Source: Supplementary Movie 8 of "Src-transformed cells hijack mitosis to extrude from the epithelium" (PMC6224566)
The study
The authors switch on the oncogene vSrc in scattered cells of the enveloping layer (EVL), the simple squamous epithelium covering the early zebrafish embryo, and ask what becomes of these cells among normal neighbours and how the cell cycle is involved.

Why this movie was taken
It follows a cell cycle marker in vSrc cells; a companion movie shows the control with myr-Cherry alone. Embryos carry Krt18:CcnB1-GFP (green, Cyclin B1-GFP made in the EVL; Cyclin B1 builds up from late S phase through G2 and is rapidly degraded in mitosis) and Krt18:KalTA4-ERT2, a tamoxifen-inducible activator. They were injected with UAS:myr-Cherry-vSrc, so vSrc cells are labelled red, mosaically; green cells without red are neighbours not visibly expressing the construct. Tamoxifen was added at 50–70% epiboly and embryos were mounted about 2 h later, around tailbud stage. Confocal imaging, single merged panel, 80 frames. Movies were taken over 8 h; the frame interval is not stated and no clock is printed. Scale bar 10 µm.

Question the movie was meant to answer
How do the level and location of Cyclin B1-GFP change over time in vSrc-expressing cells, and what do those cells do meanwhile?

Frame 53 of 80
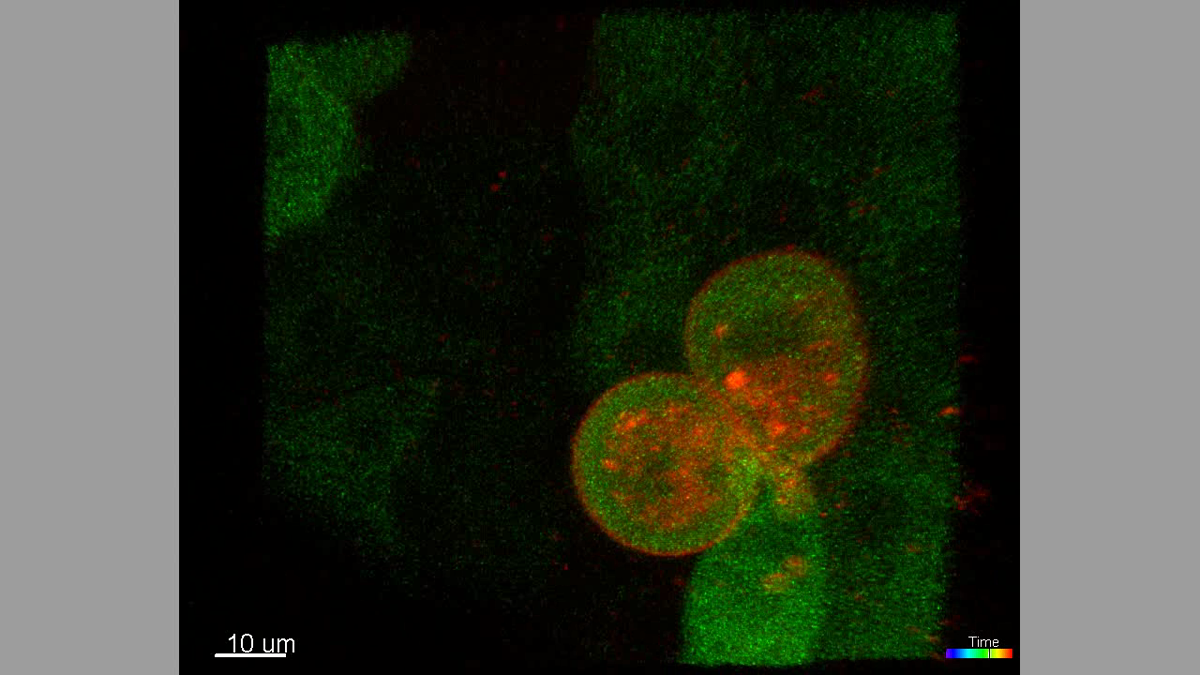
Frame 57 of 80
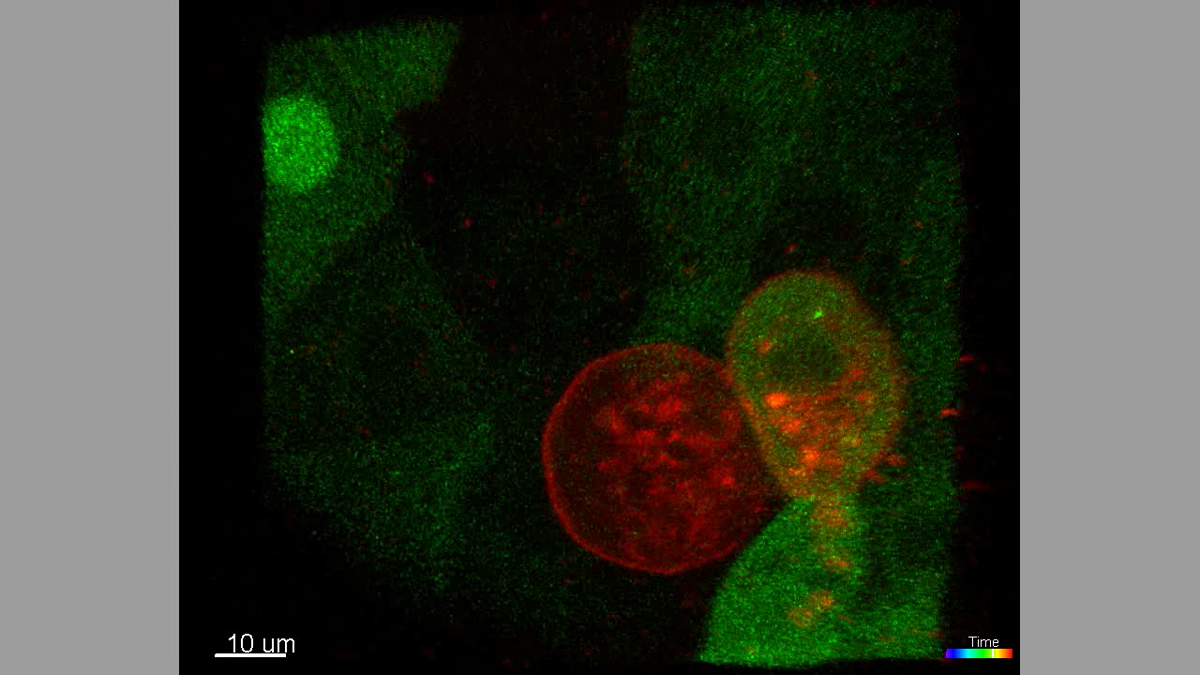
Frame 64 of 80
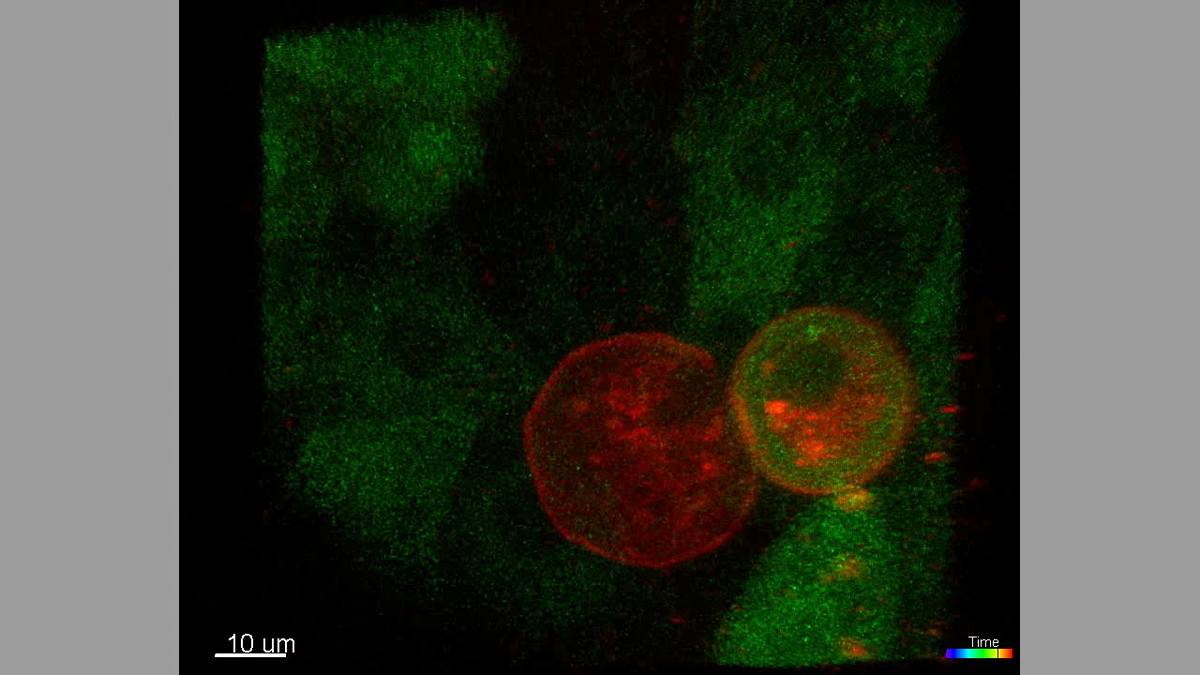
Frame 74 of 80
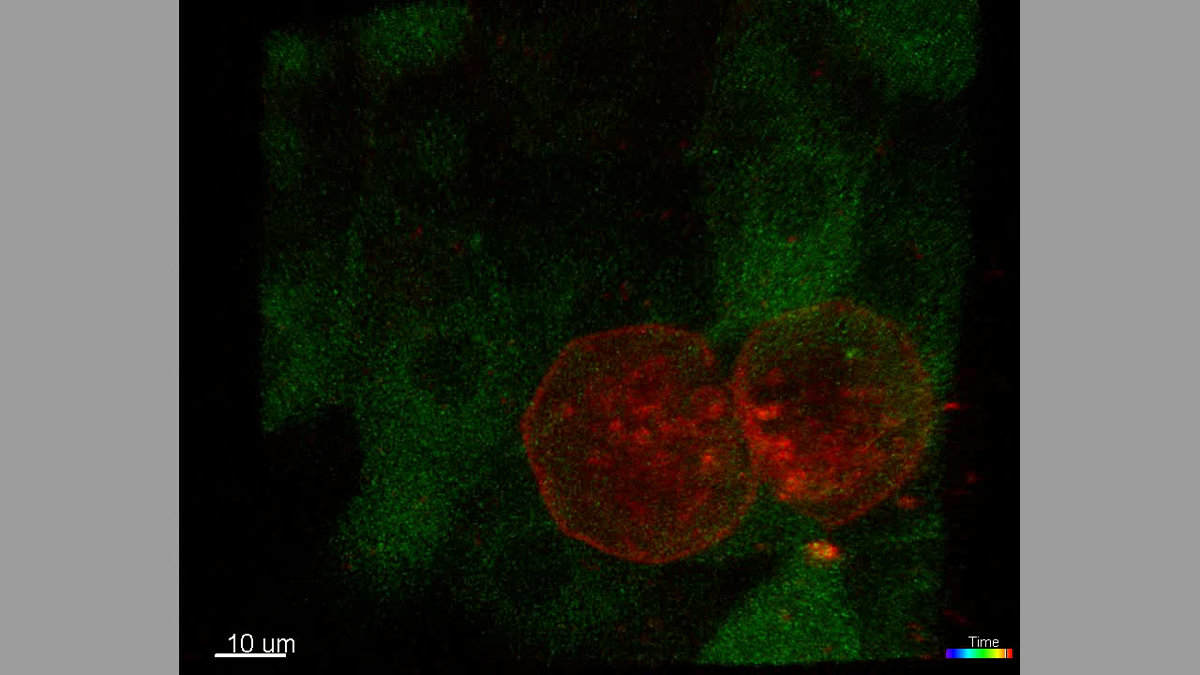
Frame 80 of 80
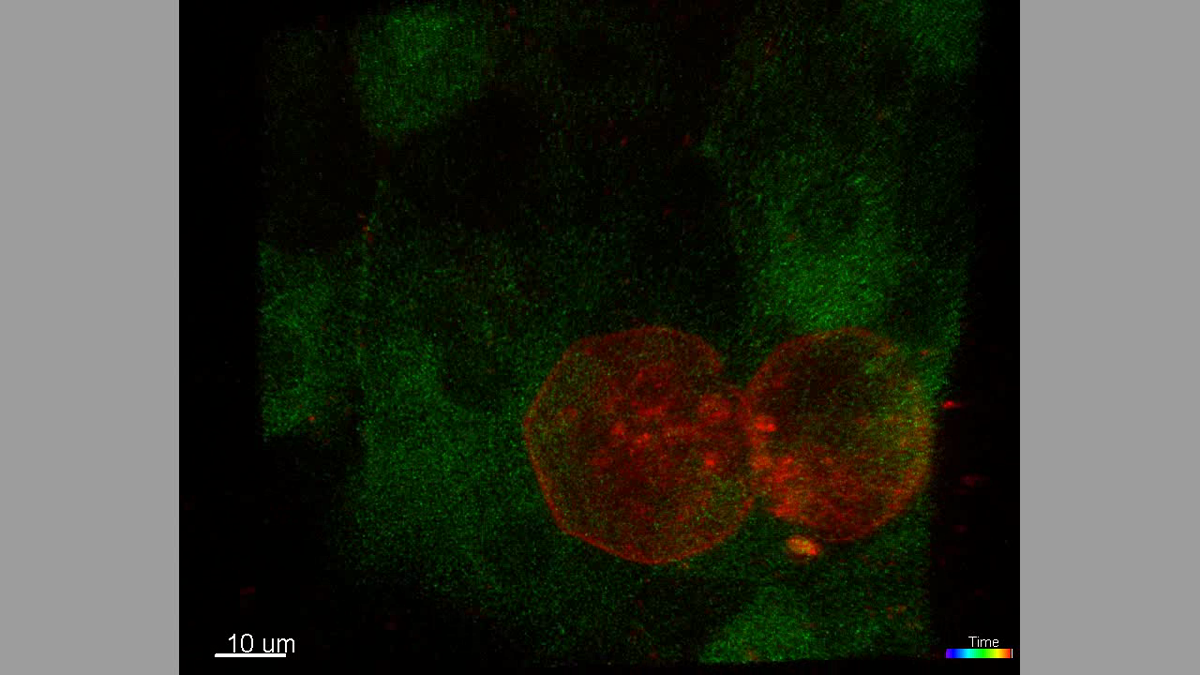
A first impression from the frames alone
Nuclear exclusion fails first, then the cytoplasm empties before the nucleus. Seen (earlier notes): the nucleus holds about 0.6-0.7 of the cytoplasmic signal through frame 67 and equals it by 71-72. At 73 the cytoplasm has largely emptied while GFP lingers in the nuclear area, and at 74 both are gone. A dividing neighbour reached about threefold nuclear excess. Inference: this two-step order could be a leaky envelope followed by plasma membrane failure, or a weak attempted mitotic entry that aborts. It is the best place in the movie to separate the authors' cell cycle question from cell death.

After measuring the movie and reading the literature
Nucleus may leak before a cell bursts
In one fish skin cell carrying a cancer gene, a protein normally kept out of the nucleus became equally bright inside and outside it shortly before the cell swelled and lost its contents, but dimming of the whole picture at that moment and the lack of a nuclear marker mean a leaking nucleus is possible, not proven.

What is firm is narrow. Two of two vSrc cells in this movie lose their Cyclin B1-GFP within one or two frames, keep the membrane Cherry and swell. That is what a bursting cell does, and degradation of a cyclin would not explain the swelling.

The finding concerns what comes before, in the second cell. Its nucleus, seen as a hole in the Cherry label, is darker in GFP than the cytoplasm until about frame 68 and equal to it by 70-72. This was scored in one cell; the first cell's nucleus cannot be placed well enough to count for or against.

Three measurements weaken the reading. The whole field dims at frame 69, and across that step nuclear GFP stays constant while the shell falls to 0.79 and neighbours to 0.56-0.78 of their former level. I therefore see relative change, not GFP entering. Second, the time course depends on the reference: a slow climb from frame 62 against the outer shell, but wavering values and then a jump at 68-70 against perinuclear cytoplasm. Third, the light remaining at frame 73 lies between the nucleus and the cell centre. Half or less of it is over the nuclear hole, and a cell-centred disc covers as much or more at most thresholds. A rupture during the z-stack could produce that. The claim that the cytoplasm empties before the nucleus is thus not supported.

In favour of a real loss of exclusion, the red hole keeps its contrast while the green one disappears, which simple blur would not do. In favour of a leak over mitotic entry, two of two dividing cells measured, one in the control movie and one neighbour, reach 2.3-2.6-fold nuclear excess, and this cell stays near parity. Parity is also a brief stage of normal import, so an aborted entry stays open. Cause and mechanism are untested.

The source paper already reports partial envelope permeability without breakdown in extruding vSrc cells and draws it as a broken nuclear outline. Its Fig. 4b uses this pair but skips the transition. Nuclear leakage before death is known in apoptosis, and lamina rupture before cell rupture in NETosis. What is left is one cell with a suggestive timing. It deserves a repeat with z-sections, an inert GFP and a lamin marker before being used to separate cell cycle from cell death.

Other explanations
1. Optical change: focus, attenuation, rounding or rotation (about 30%). FOR: field-wide dimming at 69; nucleus x1.00 while shell x0.79 and neighbours x0.56-0.78; ROI moves with cell drift. AGAINST: red-hole contrast hardly changes. A depth-dependent green loss is not excluded.
2. Weak or aborted mitotic entry (about 15%). FOR: the Movie 7 division passes 0.55 and 0.86 at frames 72-73 before excess, so parity alone does not exclude it. AGAINST: that control reaches 2.59 by 75 and the Movie 8 neighbour jumps 0.88 to 2.25 in one frame, 2 of 2 dividing cells measured; the vSrc cell shows no such excess before it empties. Without a Cdk1 sensor this stays open.
3. Other causes of parity (about 5%), for example changed import/export.
For the second step alone: rupture partway through the z-stack would leave a cell-centred remnant at 73, and the overlap test favours or equals this. Slice order is unknown.
For the final loss: cyclin degradation is unlikely given swelling, 2 of 2 cells; bleaching cannot act in one cell only.

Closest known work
Nearest: PMC6224566, the source (opened in passages). Same: partly permeable nuclear envelope in extruding vSrc cells, without full breakdown. Differs: there nuclear markers leak outward around extrusion; here a cytoplasmic marker reaches parity after rounding, just before emptying. What remains new is that timing, in 1 cell, with the cause untested.
PMC7184752 (opened in passages), review: nuclear leakiness with entry of 104 kDa 4xCherry early in apoptosis, before caspase activation. Same order of leak then death; differs in cells and in the form of death.
PMC6138659 (opened in passages), NETosis: lamin layer tears around the start of chromatin expansion (56 min), membrane ruptures at 116 min. Same order; neutrophils and chromatin swelling.
PMC4240608 (opened in passages): Cyclin B1 overexpression causes death without robust mitotic arrest in HeLa; no envelope sequence in what I read.
PMC9773396 (not opened, abstract): increased envelope permeability late in parvovirus infection.

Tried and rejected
Withdrawn: an hour-long steady climb (depends on the outer-shell reference). Withdrawn: nuclear location of the frame 73 patch. Withdrawn: cell 1 as a case without equalisation. Its core/shell is 0.72-0.73 at 53-54, but a nucleus-placed ROI reads 0.96 and 0.95 at 51-52, then 0.73 and 0.83 at 53-54 with a weak red hole (red ratio 0.92, 0.91), so it is not scorable. The H2B recording: perinuclear GFP rises 6.6 to 22 over frames 44-69, but the nucleus is saturated, the cell contracts and halo is not excluded; not counted. Red bleed-through is small: empty red cell about 11-13 in green. Missing tests that cannot be run here: z-sections, lamin or H2B with an inert GFP in the same cell, Cdk1 sensor, dye entry, faster frames.

